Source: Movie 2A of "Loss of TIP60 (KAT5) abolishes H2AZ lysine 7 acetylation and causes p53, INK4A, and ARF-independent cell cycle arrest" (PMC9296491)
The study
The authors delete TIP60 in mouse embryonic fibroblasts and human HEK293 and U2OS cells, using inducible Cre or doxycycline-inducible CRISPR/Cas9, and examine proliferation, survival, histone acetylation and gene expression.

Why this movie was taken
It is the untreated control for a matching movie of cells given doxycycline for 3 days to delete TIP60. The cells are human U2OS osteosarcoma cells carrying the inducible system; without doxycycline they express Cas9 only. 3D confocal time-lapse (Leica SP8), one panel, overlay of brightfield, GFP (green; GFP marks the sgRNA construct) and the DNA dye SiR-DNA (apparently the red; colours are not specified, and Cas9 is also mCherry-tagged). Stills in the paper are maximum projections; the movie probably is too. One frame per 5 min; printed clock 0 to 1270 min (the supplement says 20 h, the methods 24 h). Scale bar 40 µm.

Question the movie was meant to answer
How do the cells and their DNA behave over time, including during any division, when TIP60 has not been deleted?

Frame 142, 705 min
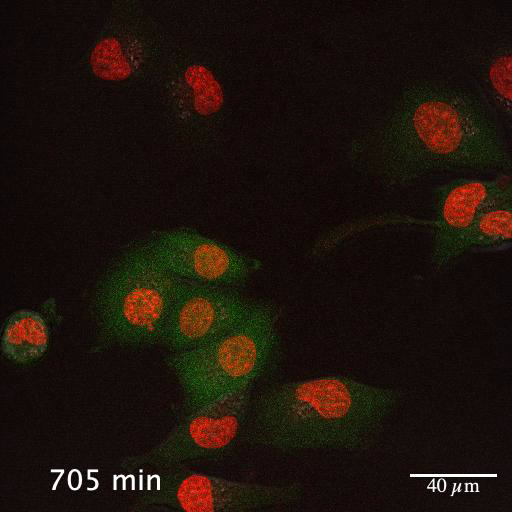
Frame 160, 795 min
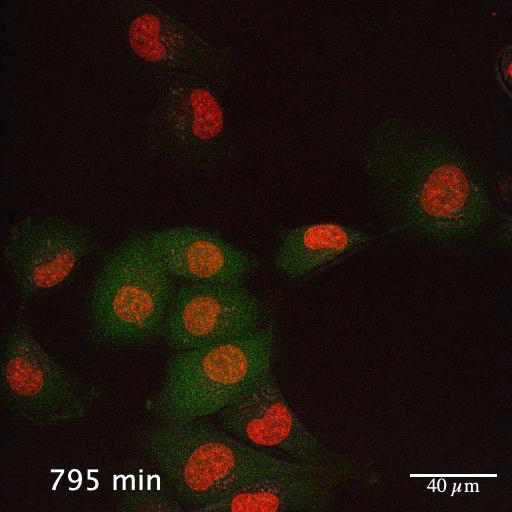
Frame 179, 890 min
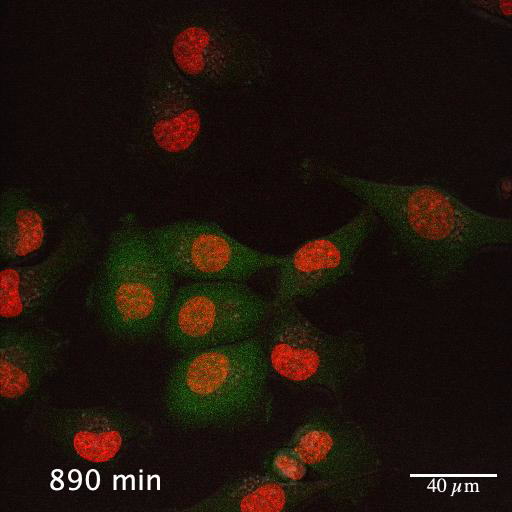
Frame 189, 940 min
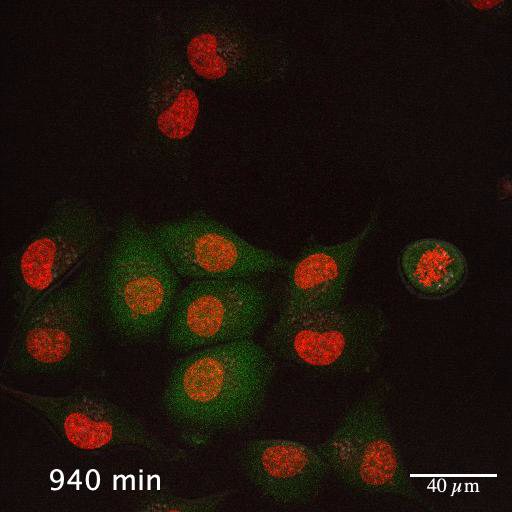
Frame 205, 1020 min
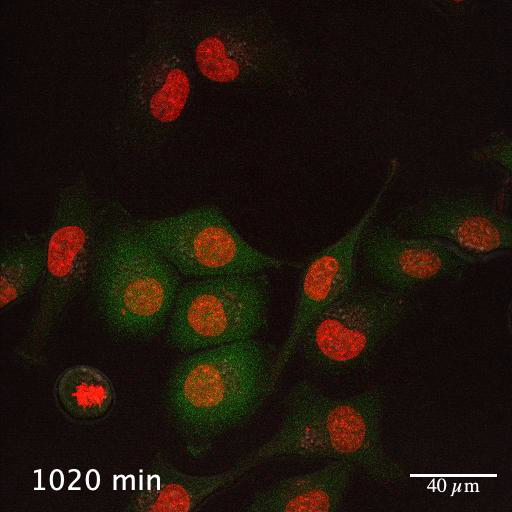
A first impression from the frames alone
A freely migrating sister pair appears to orbit through about half a turn in one direction. After separating, these sisters do not disperse, although open substrate surrounds them. Following the line from the originally left sister to the originally right one across the sheets, it lies nearly horizontal at 640 to 705 min, steeply downward at 795, about vertical at 870 to 890, reversed and diagonal at 1020 to 1065, and fully reversed by about 1160 to 1195. The turn looks one-way and fairly steady. The nuclei first close in, to very roughly 30 µm around 940 to 1020 min, then part again by 1255. Persistent rotation of cell doublets is known from epithelial and endothelial cells, mostly under confinement. It is less expected in unconfined mesenchymal-like U2OS cells. Inference: mirror-image polarity inherited at division, or mutual contact steering, could make two sisters circle. One pair could also do this by chance.

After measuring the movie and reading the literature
Two sister cells circle halfway round each other
Two freshly divided bone-cancer cells crawled half a turn around each other over about eight hours; only one of seven sister pairs did this, and two pairs of non-sister neighbours in the same movie turned about as far.

Tests that could not be run come first: no other movie opened offers a usable sister pair, and there is no actin, adhesion or centrosome label, so cause is untested.

When a U2OS cell at the top of the control field divides at about 535 min, its daughters part but do not disperse. The first reader saw them circle each other by half a turn. That is real, in this one pair. Tracking every frame shows the line joining the nuclei hovering at 10-22° until 700 min, then sweeping clockwise on screen by 179° between frames 142 and 240, with no backward step at 25-min sampling. Over the whole record 86% of steps agree. The nuclei approach to 26 µm and end 66 µm apart. Identities are safe, and drift cannot rotate such a vector.

The meaning offered, inherited mirror-image polarity or special steering between sisters, is not supported. Only 1 of 7 followed sister pairs did it, or 1 of 3 followed for eight hours or more, the other two sitting in a slow green cluster. Two pairs from different mothers or different entry points turned about as far. One swung about 178° the other way in 160 min; the other, two green cells of different mothers, turned 169°, mostly early. The turn also begins about 2.5 h after division rather than at it.

Chance is harder to settle. Randomly directing the sisters' own paths gives a half turn in 7%, or 10% of trials in which the nuclei stay 20-60 µm apart. Checked tracks of other motile cells give 14%, or 5 of 35 trials that stayed close. Against chance, those faster cells stayed close in only 35 of 27,478 trials. When slow green cells were included, 7,145 trials stayed close but only 1 made a half turn, and no surrogate was as close, as far and as one-way together. The pair and time window were picked after viewing, which these figures do not correct for. Some contact steering is plausible; the bodies seem to abut in some frames and not others.

The source paper uses the movie for mitotic timing only. Pair rotation without confinement is already documented: MDA-MB-231 doublets, many arising by division, rotate almost invariably, with a mean period of 305 min (PMC8491951). What remains is a slow, loose, single half turn in another cell line, seen once.

Conclusion: observation confirmed, sister-specific interpretation not supported, low interest.

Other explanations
1. Pure chance, independent walkers: about 30%, inside the 70%. For: own-path and motile surrogates 7-14% for the angle, post hoc choice. Against: joint closeness plus half turn is 5 of 27,478 and 1 of 34,312, with none as one-way. 
2. Contact- or adhesion-driven doublet rotation as in MDA-MB-231: about 25%. For: persistent closeness, one-way angle, both cells contribute, bodies appear to abut in frames 152-200 (by eye). Against: a single slow half turn, bodies look separate at 142, 168 and 212, and the cells then part. 
3. Mirror-image polarity inherited at division: about 3%. For: granules face inward just after division. Against: turning starts about 2.5 h later, both paths curve the same way by eye, 6 of 7 sister pairs do not do it, non-sisters turn too. The decisive test, labelled centrosomes, cannot be run. 
4. Fixed handedness: under 2%; the two other half-turning pairs went the opposite way. 
5. Tracking, drift or splice artefact: under 2%.

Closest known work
PMC8491951 (opened): MDA-MB-231 doublets in low-density 2D culture, formed by division or by random encounter, 'almost invariably' rotate; 57 tracked, mean period 305 ± 371 min, reversals common, reproduced by a cellular Potts model with self-propulsion plus adhesion. Same: unconfined cancer cells, post-division pair, cells moving round each other. Different: cell line; repeated turns in contact there, against one half turn at 26-54 µm here. What is left as new is only the cell line and the slow, loose, single half turn, in one pair. PMC5161303 (not opened, abstract only): model of colliding cells that reverse, stick or walk past one another on micropatterned lines. PMC4824460 (not opened): cell ensembles on micropatterns. Searches for U2OS pair rotation and mirror-image sister paths found nothing on point.

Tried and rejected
Identity swap. Drift or spliced frames. Straight-line pass, which would need nuclei to meet within 1 µm. My first pairing took 11-14 as sisters; frames 52-92 show that the sisters are 5-11 and 4-14, and this was corrected. The 26-27 turn (271°) is not used because the cell divides within track 27; 13-15 is used only to frame 136, before a third nucleus comes close. The first pooled surrogate contained linking errors and was rerun with checked tracks. No usable sister pairs in Movie 2B or 1A.

